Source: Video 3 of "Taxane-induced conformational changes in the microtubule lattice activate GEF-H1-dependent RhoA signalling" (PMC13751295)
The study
The authors ask whether drugs that bind and stabilise microtubules, such as the taxane paclitaxel, affect signalling by the small GTPase RhoA and the actin cytoskeleton in cultured cells outside mitosis. They compare several drugs and cell lines, and also use purified proteins.

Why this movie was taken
It is one of a set of live recordings of actin before and after drug addition; a separate movie shows the same cell line given only the solvent, DMSO. The cells are 1205Lu human melanoma cells stably expressing eGFP-Lifeact, a live marker of filamentous actin. There is a single panel, shown in inverted grey, so darker means more signal. Imaging was by spinning disc confocal microscopy at 37 °C, one image per minute. The first 10 min are untreated baseline; then 10 µM paclitaxel is added, marked by a pink border and '+PTX', and filming continues for another 1 h. Clock in hh:mm, running from 00:00 to 01:10. Scale bar 20 µm. Whether these cells were serum-starved beforehand is not stated for this movie.

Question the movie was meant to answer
Do cell shape and the organisation of filamentous actin change after paclitaxel is added, and if so how, when and where?

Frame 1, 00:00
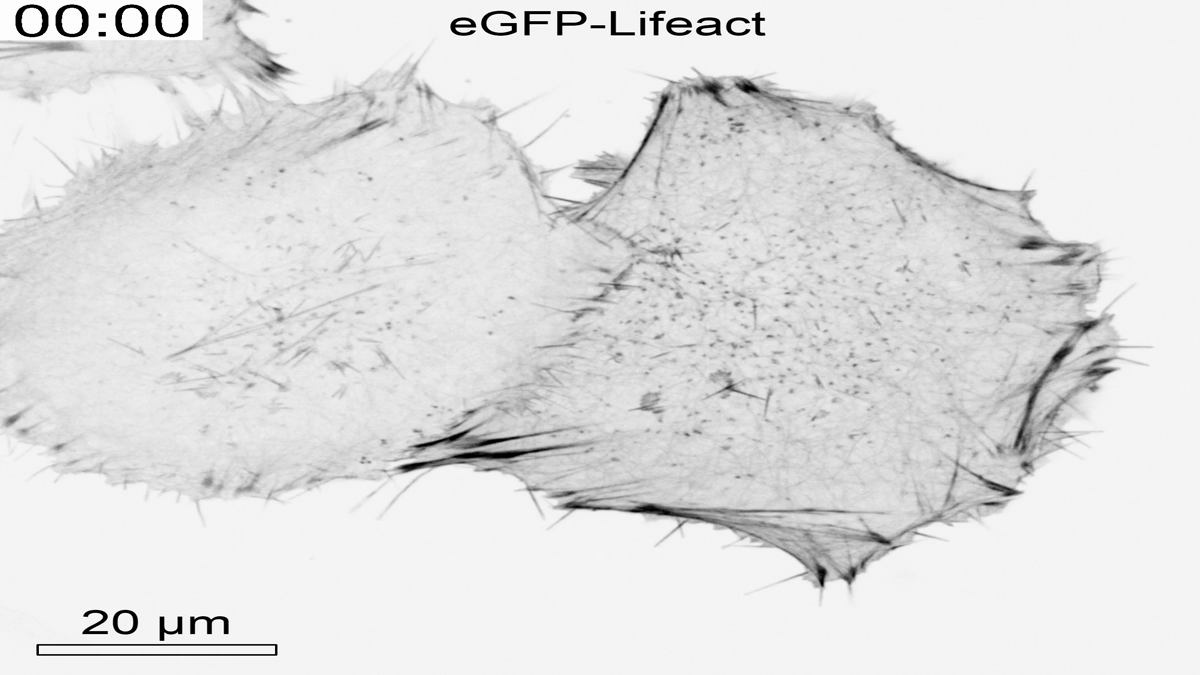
These melanoma cells hold their shape through a balance between actin filaments, which myosin II pulls into contractile bundles anchored at adhesions, and the branched or bundled actin that pushes the edge outward. From other work, RhoA tips this balance toward contraction: through ROCK it activates myosin II, and through formins such as mDia it promotes filament assembly. Microtubules feed into RhoA partly by binding and restraining its activator GEF-H1, which is released when they depolymerise. Paclitaxel instead stabilises microtubules, so the experiment asks whether that also alters RhoA output; Lifeact reports only the actin side.

Before drug, two well-spread cells touch, with part of a third nearby. The right-hand cell concentrates F-actin in thick bundles along its margin. Its edge curves inward between pointed, actin-rich corners, as expected of tensed arcs strung between adhesions. Its interior holds a fine meshwork and many small puncta, perhaps endocytic patches or podosome-like structures, but few long stress fibres. The left-hand cell has fainter Lifeact, possibly from lower expression, with short central fibres and slender marginal bundles. Spikes around both cells could be filopodia or retraction fibres. Contractility therefore looks modest and mostly peripheral, leaving room for central stress fibres to appear.

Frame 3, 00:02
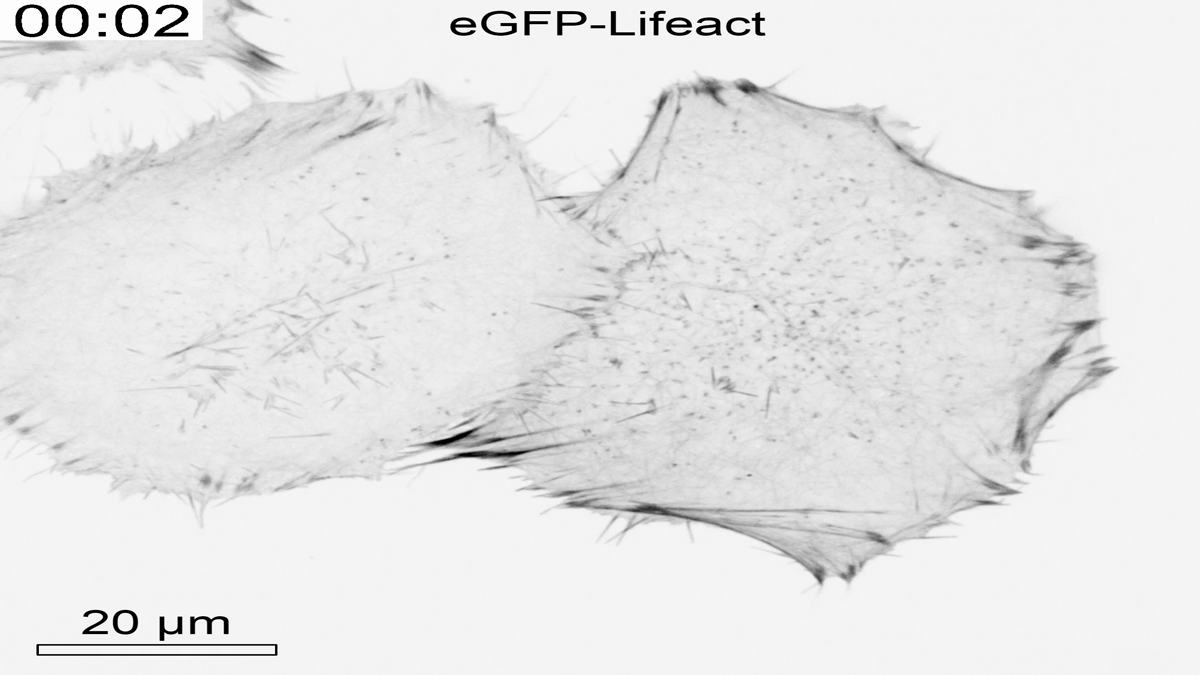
Still untreated, the cells keep their overall shape while remodelling actin within it, which sets the background any drug effect must exceed. The right-hand cell's corners and main marginal arcs stay in place, so its adhesions are probably holding under steady tension. One thick bundle along its free side, however, turns paler and frays over the two minutes. That could be local filament disassembly or relaxation, but Lifeact dims by roughly a third in both cells together, so a shared focus shift or bleaching explains much of the paling.

Faster turnover shows at the edge and in the interior. A small fan-shaped protrusion in the notch between the two cells breaks into spikes within a minute and is then lost, as expected of a branched-actin protrusion that failed to anchor. Many puncta and short rods appear, vanish or shift between minutes, while the left-hand cell's longest central fibre persists. Such brief lifetimes favour endocytic or other transient actin patches over stable podosomes, though one-minute sampling cannot settle it.

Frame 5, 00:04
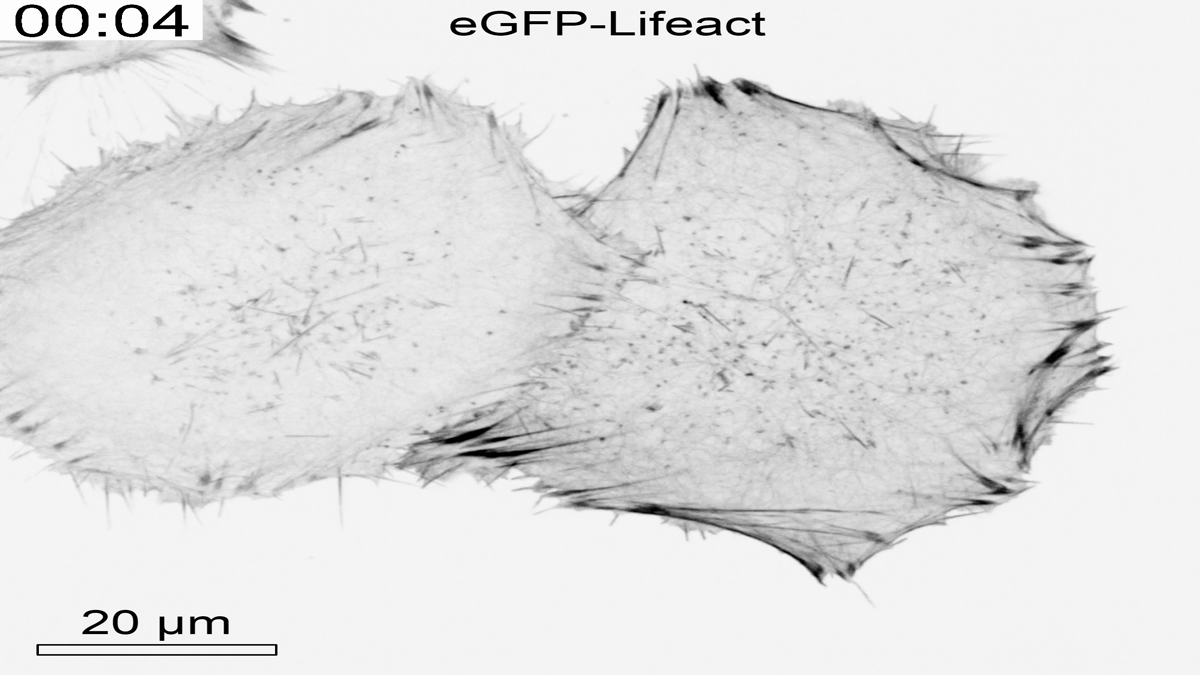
Still without drug, the right-hand cell pushes thin actin sheets past its tensed margin while the contractile bundles behind them hold position. Along its upper free edge, a fan spreads beyond the curved arc by 00:03 and is still there at 00:04, now crossed by spikes, as expected if branched actin drives the sheet and some filaments bundle into filopodia. A smaller fan at the cell's outer end appears at 00:03 and is gone a minute later. Protrusion and peripheral tension therefore coexist, and the corners do not move.

Lifeact is sharper and stronger again in both cells after dimming together through 00:03. This joint, abrupt recovery argues against bleaching, and against actin loss in either cell, and makes focus the likelier cause, so the apparent fraying of the marginal bundle is weak evidence for relaxation.

The left-hand cell's long central fibre is no longer distinct among shorter, reoriented rods, so even its more persistent interior filaments turn over within minutes at baseline.

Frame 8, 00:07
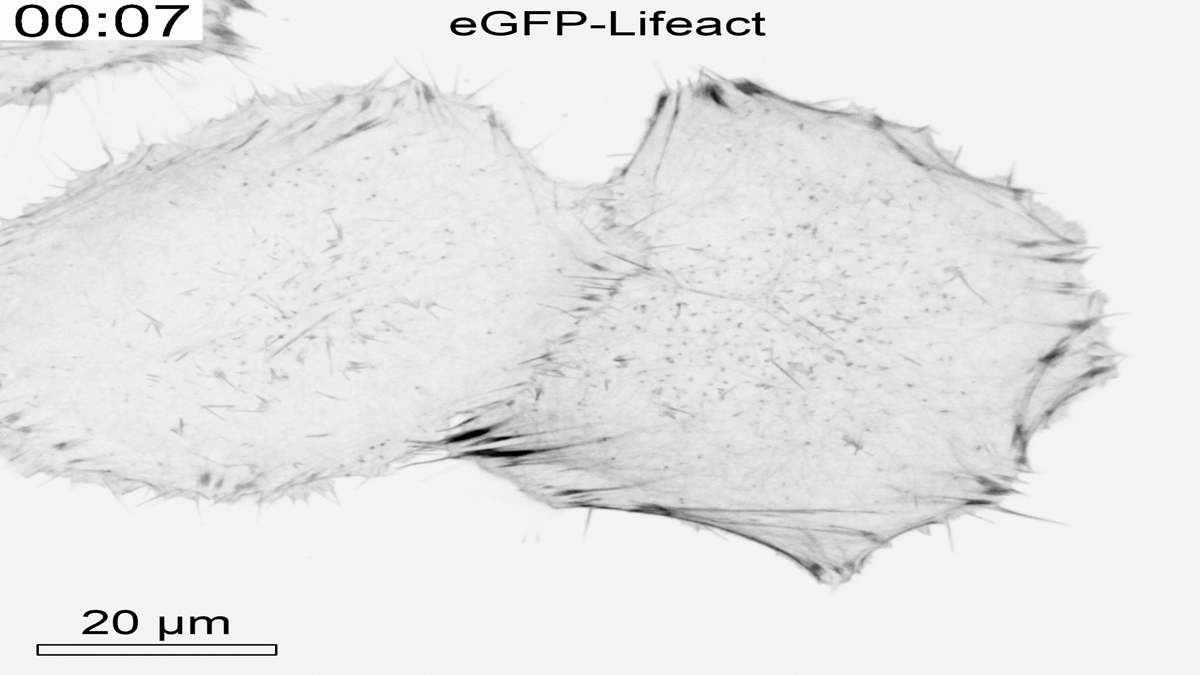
Still untreated, the right-hand cell keeps testing its surroundings with short-lived protrusions while its contractile frame holds. Along the upper free edge, the spiked fan mostly collapses by 00:05, leaving a narrow web of actin outside the old arc. By 00:07 a new smooth sheet bulges just beyond the next corner. Beside the lower junction, a sheet spreads at 00:05, is reduced to a pale, spiky remnant at 00:06 and is gone a minute later, probably because its adhesions never matured to resist retraction. The thick bundles at that junction and the main corners stay put.

Some interior actin lasts longer than the puncta: two small star-like clusters with rod-shaped arms remain recognisable for about three minutes in the right-hand cell, changing shape as they go. They may be local nucleation or bundling sites.

Lifeact pales again in both cells together, repeating the earlier dip, so focus remains likelier than actin loss. No central stress fibres have assembled.

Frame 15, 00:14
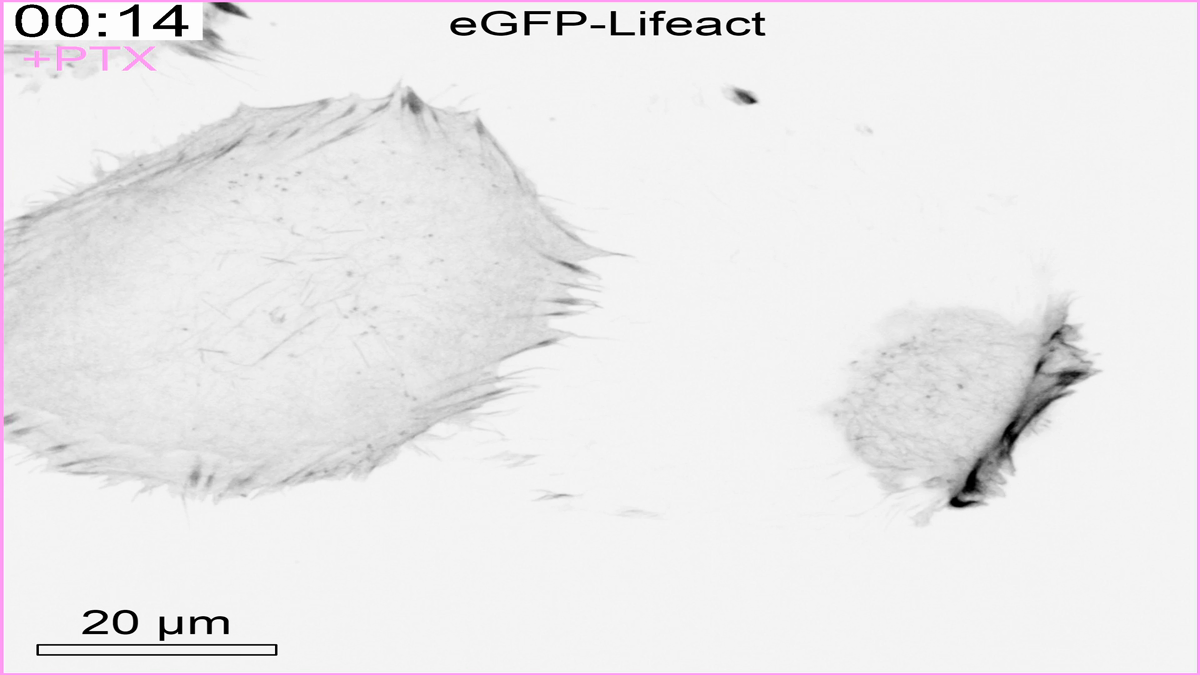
Within a few minutes of paclitaxel, the right-hand cell tears free of its neighbour and collapses, as expected if contractile tension overcomes adhesion. Up to 00:10 its corners hold. By 00:12–00:13, with drug present, interior puncta fade in both cells even compared with equally bright baseline frames, so focus alone is an unlikely cause; rods remain. At 00:13 a gap spanned by thin fibres opens beside the lower junction. Within the next minute the cell loses about four-fifths of its spread area, recoiling 20–30 µm toward its outer end, where a dense actin band still anchors it. An actin remnant at the former upper corner and scraps near the junction show attachments that ripped away. In the same minute the third cell, separated from this one, also loses its tensed margin, keeping only a spiky corner.

Such speed suggests release of stored tension rather than gradual remodelling. In other cancer cells paclitaxel quickly frees GEF-H1 from microtubules and activates myosin II through RhoA (PMC13559774), which would fit; two cells retracting together makes chance detachment less likely. Disturbance is still possible, since the whole field shifts by about 1.5 µm between 00:10 and 00:11. The left-hand cell stays spread, though its freed edge now curves inward between pointed tips. No long central stress fibres preceded the collapse.

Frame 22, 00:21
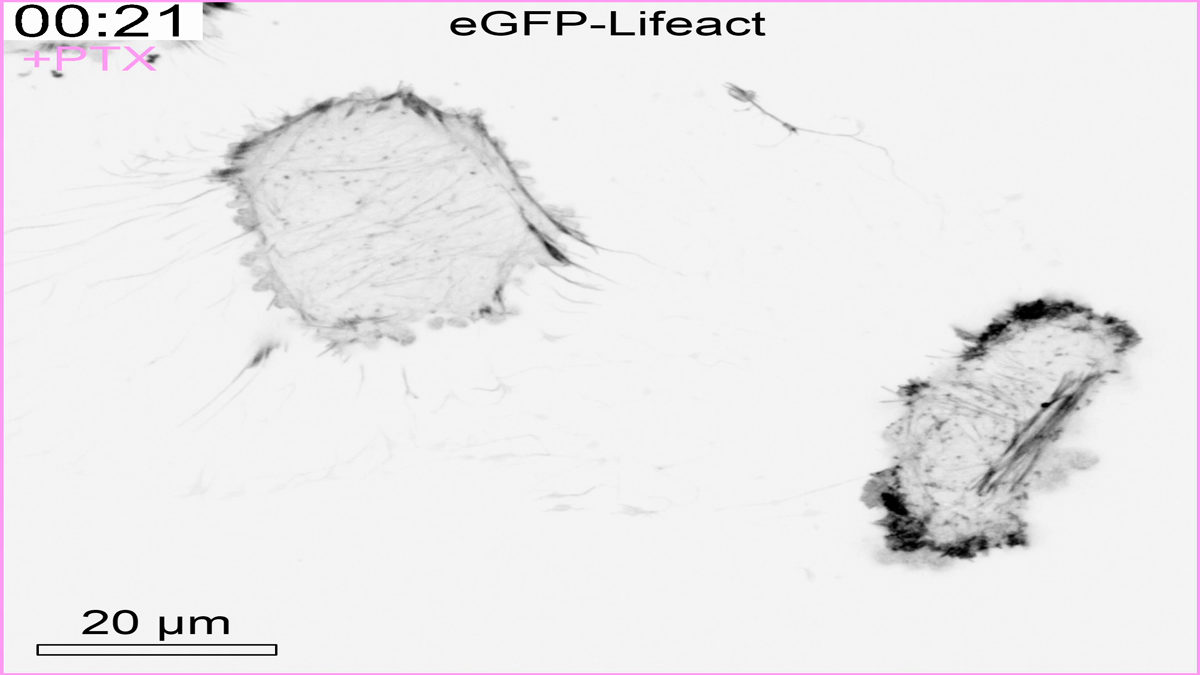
Contraction has now overtaken the left-hand cell too, the third in view to retract, which favours a shared drug response over a chance detachment. In the separate solvent recording, cells of this line kept their spread area after addition, so disturbance alone is a poor explanation, although those are different cells. Still almost fully spread at 00:15, the left-hand cell loses more than half of its visible area by 00:16 as its far and lower sides pull in, keeping its upper margin and former junction corner anchored and later showing long retraction fibres where it had spread. Rounded blebs then line its edge, as expected when myosin II raises cortical tension and pressure pushes membrane off the cortex. From 00:17 fine, roughly parallel fibres, rare before, increasingly cross its interior. Together these fit raised RhoA–ROCK activity, which Lifeact does not measure directly.

The right-hand cell goes further. Its anchoring band narrows to a single bundle while pale, actin-poor blebs swell around it. From 00:18 the bundle splays into parallel fibres, and by 00:20–00:21 dense, spiky actin ruffles extend both ends along the bundle's axis. It is partly respreading, so renewed actin assembly and protrusion accompany contractility.

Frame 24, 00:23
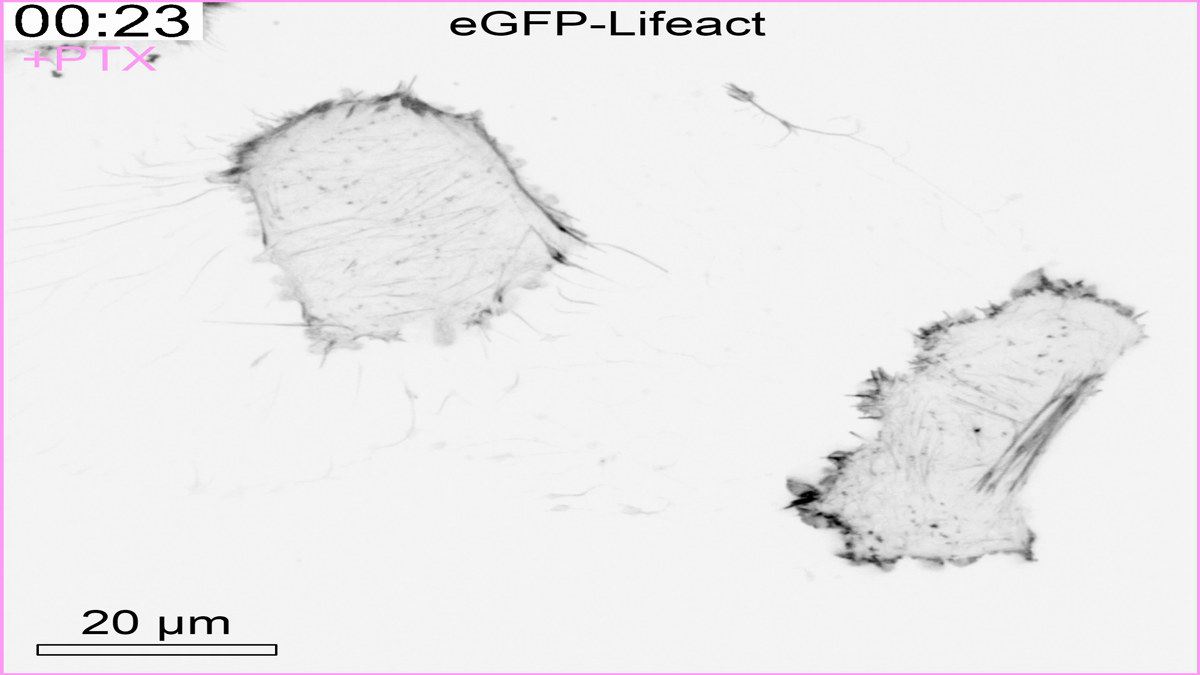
The right-hand cell is now clearly respreading, with protrusion shifting from the ends of its bundle toward the ground it lost. Its lower corner nearest the neighbour advances roughly 6–7 µm in two minutes as a spiky, actin-dense point, while the rest of that side moves out more modestly. The thick ruffles of 00:21 thin into a narrower rim with spikes and small sheets, probably as piled-up actin and membrane flatten onto the substrate and new adhesions form. The pale blebs beside the bundle disappear, consistent with cortical pressure easing locally. Yet the splayed parallel bundle barely moves, and thin fibres run across the broadening interior, so contractile structures persist as the edge advances.

The left-hand cell has largely stopped shrinking. It keeps its fine parallel fibres and straight, tensed margins, with blebs thinning along its far side but continuing below. The two cells are therefore at different stages, and respreading need not mean RhoA activity has returned to baseline.

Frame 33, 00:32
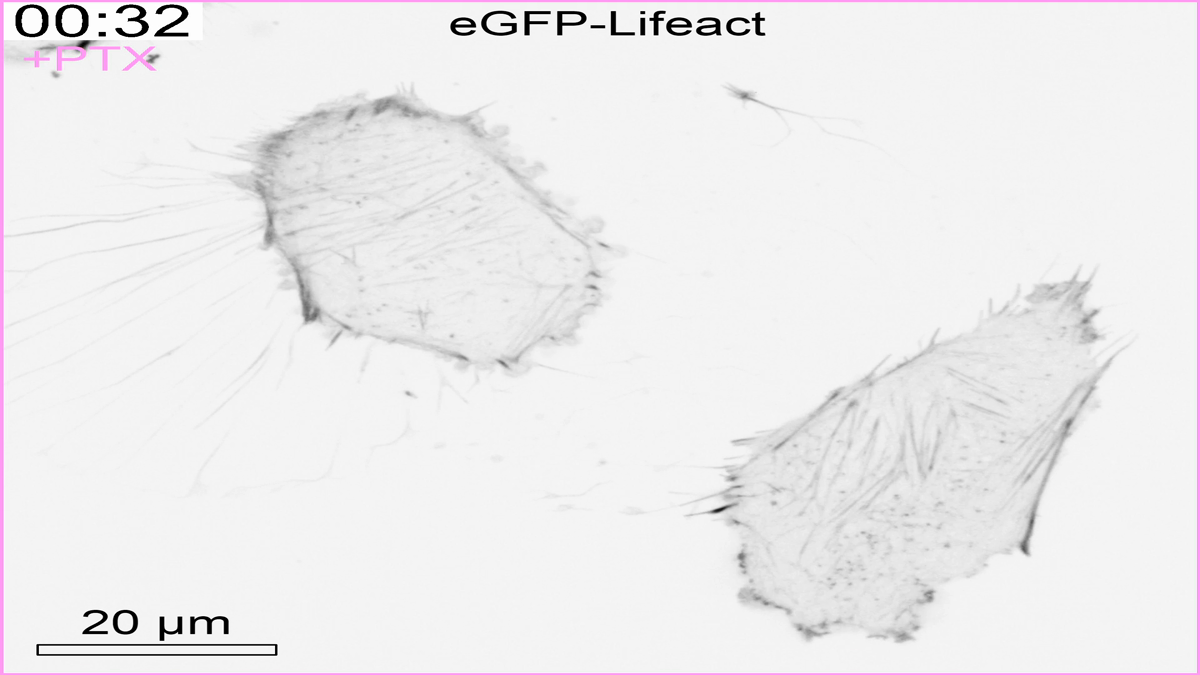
The right-hand cell now rebuilds spread area and contractile actin together, though its ends behave differently. The actin-dense corner nearest the neighbour advances another 6 µm or so by 00:25 before its edge flattens and merges with the side behind it. The lower side advances about 9 µm and becomes a broad lobe rich in actin puncta, while the upper and outer end narrows and draws back by about 4 µm by 00:30, leaving spikes. The ruffled side facing the neighbour smooths into a straighter margin. Behind it, the faint fibres of 00:23 become distinct by 00:26 and by 00:32 form fanned arrays of short, straight bundles across the interior, absent from this cell before drug. They probably grew from new adhesions under myosin II tension, as expected if RhoA drives formins and ROCK. Respreading alone can also build stress fibres, and similar fans occur in undrugged cells of this line in the solvent recording. The old thick bundle thins and separates, its outermost strands joining a tensed margin that runs to the lower corner.

The left-hand cell extends modestly toward its neighbour while its far side draws inward, trailing long retraction fibres. Its parallel fibres persist and blebs remain along the upper margin, so contractility has not clearly subsided. Lifeact fades in both cells around 00:28–00:30 and then recovers, favouring focus over actin loss.

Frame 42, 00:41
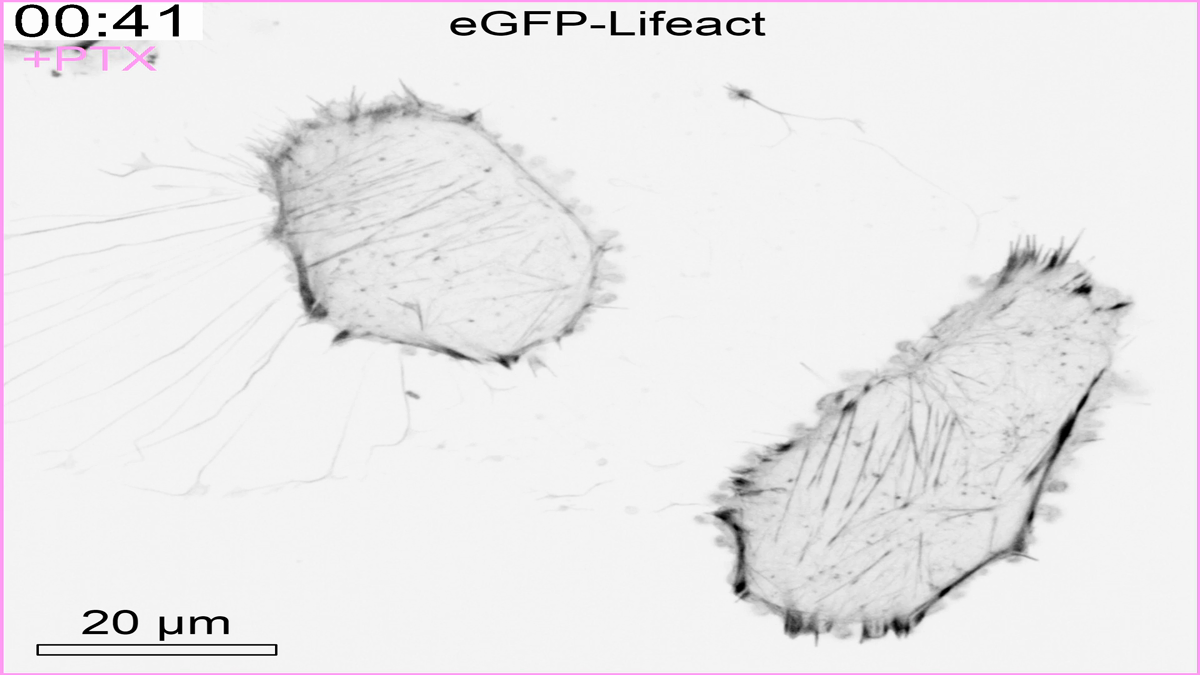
The right-hand cell is shifting from respreading back to high contractility, now on a stronger actin frame. Its upper end first pushes out a broad fan, about 6 µm by 00:35; by 00:38 the fan has consolidated into short, dense, outward-pointing bundles, probably anchored at new adhesions. The punctate lower lobe changes similarly, its edge gaining thick radial bundles while its flanks tighten into dense marginal cables. Interior fibres thicken and separate, a transverse bundle joins them from about 00:34, and by 00:38–00:41 fine fibres converge on a pinched point of the side facing the neighbour, which suggests local pulling.

Blebs return around the lower lobe by about 00:34, even as the upper fan is spreading, reach the side facing the neighbour by 00:35 and line the outer flank by 00:37, so the easing inferred at 00:23 was temporary. Rounded membrane beside thickened cables fits renewed myosin II tension, plausibly with RhoA driving ROCK and formins, though neither is measured.

The left-hand cell changes less: its far side retracts another 1–2 µm, and its fibres and blebs persist. Lifeact sharpens in both cells, so focus may exaggerate the thickening, but not create the new bundles or blebs.

